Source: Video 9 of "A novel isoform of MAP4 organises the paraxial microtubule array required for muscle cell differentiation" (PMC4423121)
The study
The authors use mouse C2C12 myoblasts, which can be induced to differentiate into muscle cells in culture, to test what different isoforms of the microtubule-associated protein MAP4 do. They deplete single isoforms with short hairpin RNAs (shRNAs) and examine the cells and their microtubules.

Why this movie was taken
It shows a living C2C12 myoblast 48 h after induction of differentiation, treated with shRNA against the isoform oMAP4; a separate movie shows a control-shRNA cell. Mono-nucleated, elongated cells were selected for this analysis. The cell co-expresses EB3-tdTomato, which labels growing microtubule ends, seen as small bright comets that the authors tracked. Single greyscale panel, fluorescence microscopy at 37°C, one image every 3 s (500 ms exposure); the printed clock runs from 0 to 120 s. Scale bar 10 µm. The treatment is not printed in the frames; it is taken from the caption and file number.

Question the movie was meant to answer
How do microtubules grow in a differentiating myoblast depleted of oMAP4, in speed, duration and direction relative to the long axis of the cell?

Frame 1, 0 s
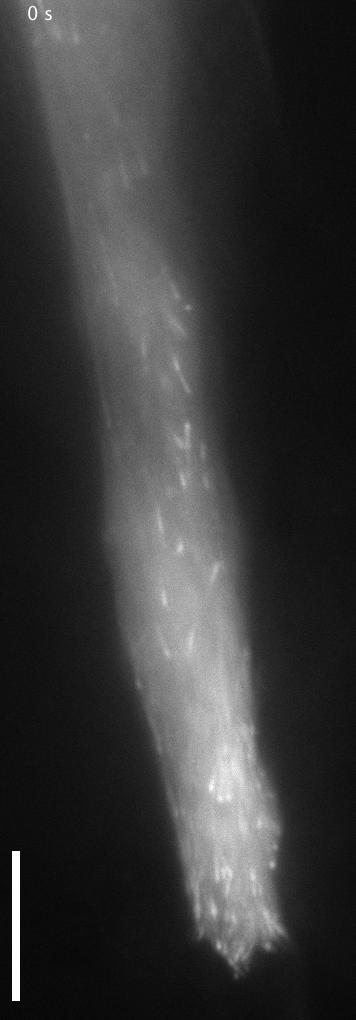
This is one end of a differentiating myoblast, a mono-nucleated cell preparing to fuse into a myotube. As such cells elongate, their microtubules are reorganised from a radial, centrosome-based array into bundles running along the cell, where they support its shape and carry traffic. EB3 binds the freshly polymerised, GTP-like lattice at growing plus ends and falls off as that lattice matures, so each EB3-tdTomato comet marks a microtubule that is growing; paused, shrinking and stable microtubules are largely invisible. MAP4 proteins bind along the lattice, and oMAP4 probably helps to order neighbouring microtubules. Its depletion here tests whether growth changes speed, persistence or alignment with the long axis.

At the start the cell is still elongated and its microtubules are actively polymerising. Separate comets, roughly 1–2 µm long, are scattered along the shaft, and most lie close to the long axis. Several are tilted, and some neighbours converge in V shapes, so alignment is incomplete. Plus ends crowd into the ragged tip, as expected if many microtubules grow outward to the cell end, although the tip's higher diffuse signal could partly reflect thickness or unbound EB3. A single frame cannot give the direction or speed of growth, nor can it attribute the tilt to oMAP4 loss without the control.

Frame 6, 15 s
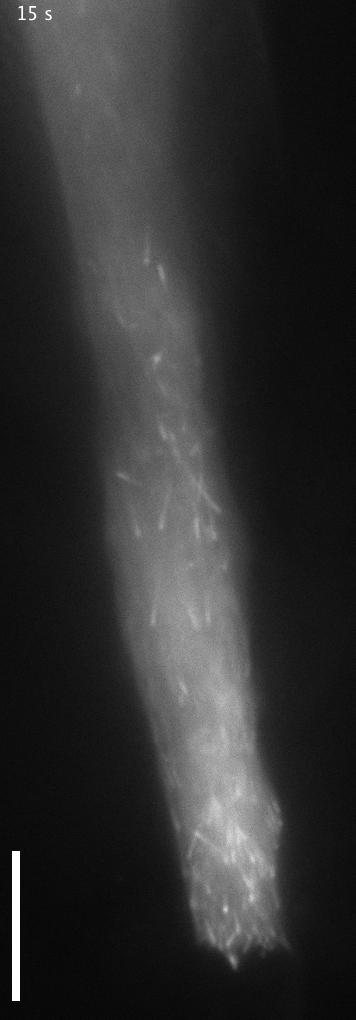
Successive positions now show which way these microtubules grow: most plus ends in the shaft advance toward the tip, adding tubulin at very roughly 0.3–0.4 µm/s by eye for those that can be followed. Some comets persist for several consecutive images, so growth in this cell is sustained rather than a brief flicker. This supports the earlier reading that many plus ends head outward to the cell end.

Order is incomplete, however. In mid-shaft, one microtubule grows steeply across the axis toward the lateral edge and slightly back from the tip, while others run diagonally and cross their neighbours. Near the tip, a long oblique comet also spans the axis; its leading end seems to advance sideways and backward, though overlapping comets could mislead here. Such crossing would fit weaker guidance of growing ends along existing bundles without oMAP4, but only the control can establish that. The cell outline barely changes, so this is microtubule growth within a stable shape.

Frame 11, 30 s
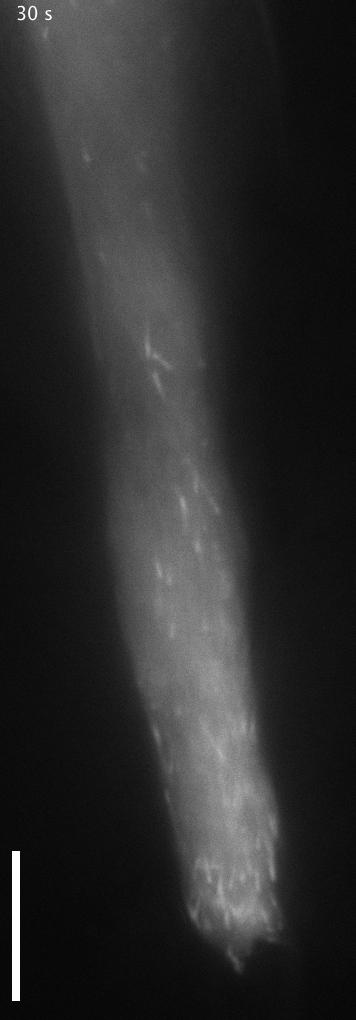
Microtubules keep growing mainly outward along the shaft, but neighbours can already be seen growing in opposite directions. In the upper shaft, one plus end holds a nearly axial course for 15 s, advancing about 6 µm tipward (roughly 0.4 µm/s). Beside it, another grows back toward the cell body at about 0.3 µm/s from the end of the previous interval to about 21-24 s; the two pass each other at 15-18 s. Each persists without obvious stalling, so at least these two neighbours are antiparallel.

Off-axis growth has different outcomes. The steep mid-shaft end loses its comet near the lateral edge within a few seconds, so it probably paused, underwent catastrophe or left the focal plane. A diagonal end farther inward follows almost the same oblique line as an earlier one, perhaps guided by an existing microtubule: tilt need not mean guidance has been lost.

At the tip, the long oblique comet has faded by 18-21 s, so its backward growth was not sustained. Other ends still cross there, while some grow along the lateral edges. The tip outline holds, suggesting that arriving microtubules turn over or deflect rather than push it outward.

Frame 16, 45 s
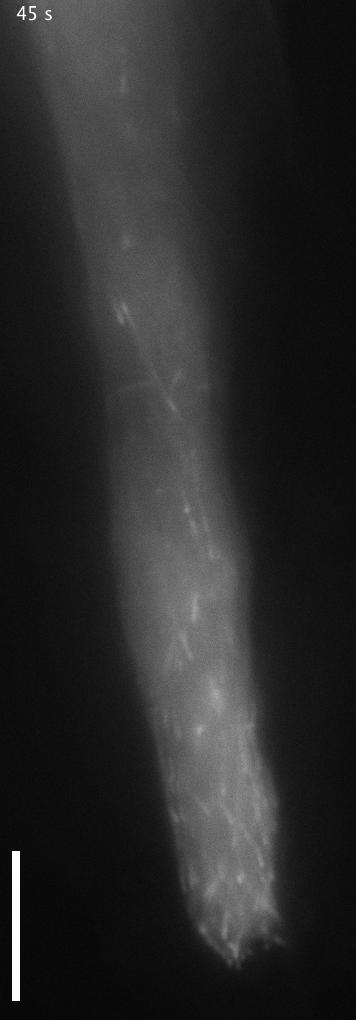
Microtubules still grow mostly toward the tip, but one short stretch of the upper shaft now carries ends heading in several directions. An oblique end, which entered from one lateral side before 27 s, crosses the shaft at about 0.4 µm/s to the opposite edge by 36 s, and its comet is gone by 39 s. From 39 to 45 s a new end grows toward the side the first one came from, at roughly 0.3 µm/s along a slightly bent path, while a short neighbouring comet creeps backward at only about 0.2 µm/s. Direction and, to a lesser extent, speed both vary here. Three ends first seen within a few micrometres of each other at 36-39 s could reflect local nucleation or poor capture by neighbours; the movie cannot separate these.

One of these three forms the upper end of a straight track. From about 36 s it grows back toward the cell body at roughly 0.3 µm/s or faster, while a comet at the track's lower end moves tipward. The faint line between them, probably weak EB3 binding along a microtubule or bundle, therefore joins ends growing apart: a straight, near-axial path can carry opposite polarities. At the tip, axial ends reach the margin while others run diagonally toward its side, yet the overall outline barely advances.

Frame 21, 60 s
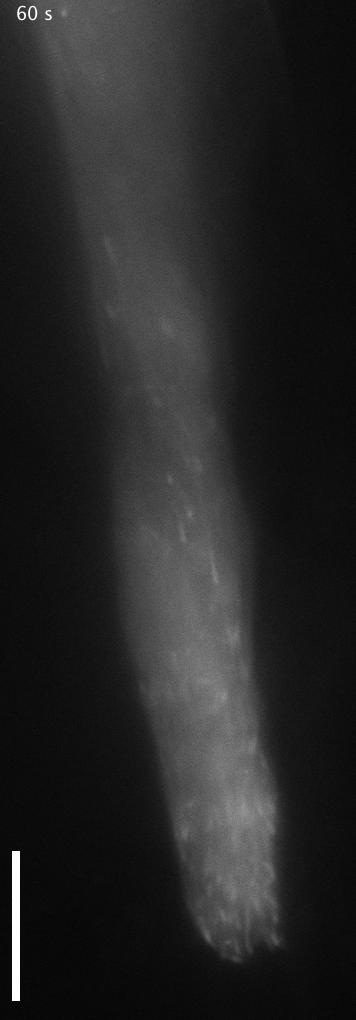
Backward growth in this cell can be as persistent as tipward growth. In the upper shaft, two comets that lay side by side at 45 s separate along the long axis. One plus end advances toward the tip at roughly 0.4 µm/s, while its neighbour, already growing backward before 45 s, continues toward the cell body at about 0.3 µm/s to 60 s, more than 20 s in all. Alignment with the axis does not guarantee uniform polarity. oMAP4 loss probably weakens the sorting of neighbouring microtubules, but a mixed-polarity array could also exist in the control.

Farther toward the tip, a microtubule grows steeply outward across the mid-shaft from about 45 to 54 s, at 0.2-0.3 µm/s, and its comet fades near the lateral edge. It starts within about 1 µm of where the steep end grew at 9-15 s and heads for the same edge, which suggests a shared origin or guide there. Most nearby ends still stream tipward in near-axial files, so the dominant order persists. Ends in the tip remain dynamic and often oblique, but crowding and softer focus by 60 s prevent reliable tracking; the cell outline has shifted by less than 1 µm.

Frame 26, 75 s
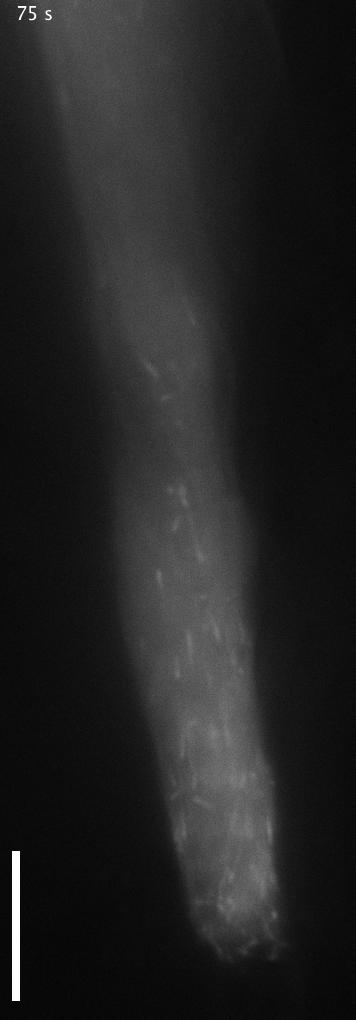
Microtubule growth stays persistent and mostly tipward here, and the same shaft supports near-axial, cross-axis and backward paths. In the upper shaft, a plus end growing in from one lateral side can be followed from about 63 s; it advances at only about 0.15-0.2 µm/s until 69 s, then continues tipward and inward at about 0.35 µm/s to 75 s. A single growing end can thus change pace, although tilt out of the focal plane could contribute. In mid-shaft another advances nearly axially at about 0.4 µm/s between 72 and 75 s, while close by a third grows back toward the cell body at nearly 0.3 µm/s from about 69 s: axial growth is again of mixed polarity.

Comets lying steeply across the axis are visible ahead of the inward-growing end at 72-75 s, where one hardly advances, and nearer the tip at 69 and 75 s. Some microtubules still escape axial guidance. Along the lateral margins near the tip, EB3 spots recur in almost the same places, perhaps because successive ends follow shared edge tracks. The tip's central point now lies about 1 µm behind its starting position, so these arriving ends are not pushing it forward.

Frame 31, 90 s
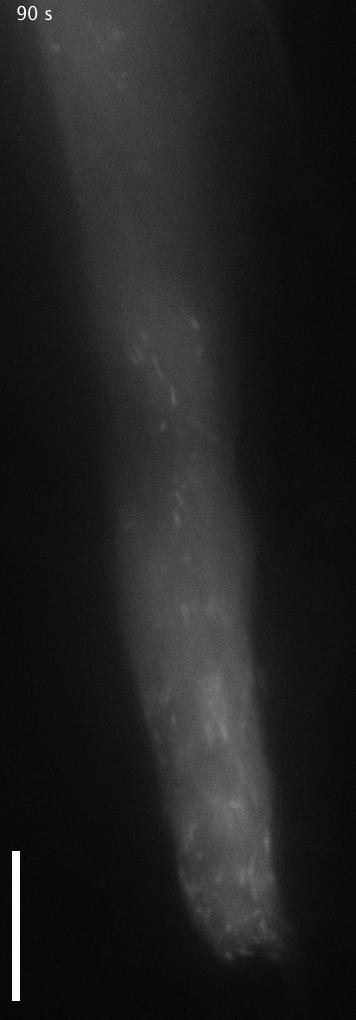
Single microtubules in this cell can grow persistently while crossing the shaft, so persistence and alignment do not have to go together. The inward-growing plus end noted in the upper shaft keeps polymerising from 75 to about 90 s and crosses diagonally toward the opposite lateral side at roughly 0.4 µm/s, similar to the axial ends. Behind it, new comets enter the same region, one growing tipward by 87-90 s on a more axial course, so a shared starting region does not impose one path.

In mid-shaft, another microtubule grows outward almost perpendicular to the axis from about 75 to 87 s, at about 0.3 µm/s, and its comet is only faint near the edge by 90 s. It is the third steep end seen to leave this spot for the same edge, so a local nucleation site or a stable guiding microtubule is likelier than random escape. Weak capture by axial neighbours could still contribute, although only the control can tie it to oMAP4 loss. The backward-growing mid-shaft end continues to about 81 s.

Comets also appear in the wider part of the cell, two converging around 81-84 s; new growth or slightly shifted focus could explain this. The tip stays crowded, and one lateral corner now reaches slightly farther forward while the central point stays drawn back.

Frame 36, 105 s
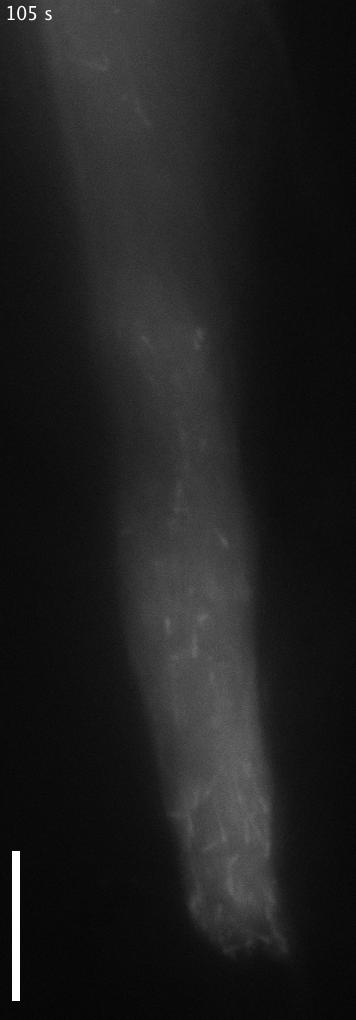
Microtubules in the wider part of the cell now show that growth speed, as well as direction, can differ between neighbours. One plus end grows mainly across the cell from 90 to 105 s at only about 0.2 µm/s, while another, followed from 93 s, grows tipward at about 0.35-0.4 µm/s and bends slightly sideways. In muscle fibres, EB3 comets are also known to speed up and slow down abruptly (PMC6759837), although tilt out of the focal plane would make growth look slower here. Both ends persist for at least 12 s, so slow growth here is not simply interrupted growth.

In the upper and middle shaft, tipward files persist, and a short transverse comet at 102 s adds to the mixed orientations. Near the tip, axial, oblique and nearly transverse EB3 streaks meet by 105 s. Much of this mesh sharpens within 3-6 s, so a focus change probably contributes, and it need not mean sudden disorder. The end of the cell is being reshaped: its central point lies more than 1 µm behind its starting position while one lateral corner has moved forward, so plus-end arrival alone does not set the edge.

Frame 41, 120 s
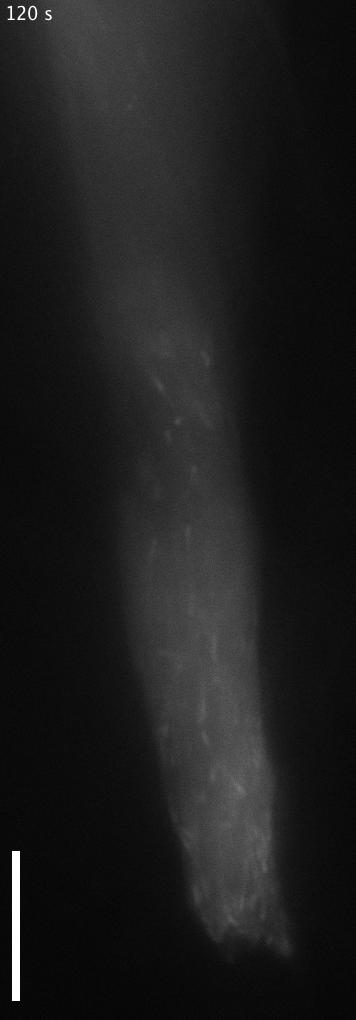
Microtubules near the tip lose much of their crossed arrangement as two oblique growing ends finish at the cell's side. Both advance toward the same lateral margin between 105 and 111 s, one at about 0.4 µm/s before shortening near the edge, and both comets are gone by 114 s. The remaining streaks are then mostly near-axial. The mesh at 105 s therefore included real sideways growth that was not sustained, probably ending in pause or catastrophe at the margin, though loss of focus remains possible. The end of the cell is now notched, with its central point drawn back and one lateral corner extended.

In the wider part of the cell, the previously slow transverse end continues at roughly 0.35-0.4 µm/s until about 111 s and then fades, so its earlier 0.2 µm/s was not a fixed property. In the upper shaft, one end grows diagonally tipward from 108 to 120 s at a similar pace, while beside it another grows obliquely back toward the cell body at only about 0.2 µm/s until 114 s. A further mid-shaft end grows backward at about 0.3 µm/s from 111 s.

Over two minutes, growth is persistent and mostly tipward, but a recurring minority runs across or back. Only the control can show whether oMAP4 loss causes this.

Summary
EB3 binds microtubule ends while they polymerise, so its comets report growth but not the stable, paused or shrinking microtubules. In this differentiating myoblast, microtubules grow throughout the two minutes, mostly along the shaft toward the cell tip, at roughly 0.3-0.4 µm/s. Order is incomplete in two ways. First, a minority grow back toward the cell body along near-axial paths: one passes a tipward neighbour at 15-18 s, one persists from about 36 to 60 s, and others follow at 69-81 s and 105-120 s. Second, some cross the shaft, diagonally at 27-36 s and 75-90 s, or steeply from one mid-shaft spot toward the same edge at 9-18 s, 45-54 s and 75-87 s. Many crossing ends lose their comets near a lateral edge, probably by pausing or catastrophe, though some may leave focus. At 105-114 s crossed growth near the tip resolves into mostly near-axial streaks. The cell stays elongated while its tip is reshaped. Declining signal (about half by 120 s) and shifting focus make late comet counts unreliable.

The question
The movie answers most of it for one cell. Without oMAP4, microtubules still grow persistently: ends followed for at least 9 s in the shaft have a median speed of about 0.32 µm/s (middle half 0.27-0.38, 56 tracks), with slower stretches near 0.2 µm/s. Several ends remain visible for 12-24 s; these are minimum durations, and easily followed ends are over-represented. Direction is mainly tipward, but at least 6 of those 56 ends grow backward. About 80% of shaft comets lie within 20° of the long axis.

In the paper's control-shRNA cell (Video 8), measured the same way, speed is similar (median 0.28 µm/s), all 164 followed shaft ends grow tipward, and about 92% of comets lie within 20° of the axis; only about 1% are tilted more than 30°, against 5-10% here. The contrast also holds for bright comets and early frames, so fading alone does not produce it. This fits a role for oMAP4 in aligning microtubules and giving them a common polarity rather than in permitting growth. It is one cell against one cell, and their shape and focus differ, so the cause and any small change in speed or duration remain unproven.

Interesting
1. Three steep ends leave nearly the same mid-shaft spot toward the same edge (9-18, 45-54 and 75-87 s), and three ends first appear within a few micrometres in the upper shaft at 36-39 s. These could be nucleation sites away from any centrosome; in adult muscle fibres, static Golgi elements nucleate microtubules that grow along stable ones (PMC6759837). A stable transverse guide or a well-focused region could also explain it. Confidence is moderate for the repeat, low for the cause. Imaging EB3 with a Golgi marker and γ-tubulin, or regrowth after nocodazole washout, would test it.

2. The central point of the tip shortens by roughly 1.5 µm between 0 and 120 s while one lateral corner advances by about 1 µm, leaving a notched end, although plus ends keep arriving. Arriving growth may not be enough to sustain protrusion, with actomyosin or adhesion loss setting the edge. Confidence is moderate for the shape change and low for the cause. Imaging actin and adhesions alongside EB3, with myosin inhibition, would test it.

3. EB3 spots recur along the lateral margins near the tip (75 s), perhaps because successive ends reuse stable edge microtubules or cortical capture sites. Confidence is low. Imaging labelled tubulin with EB3 in TIRF, and depleting CLASP, would test it.

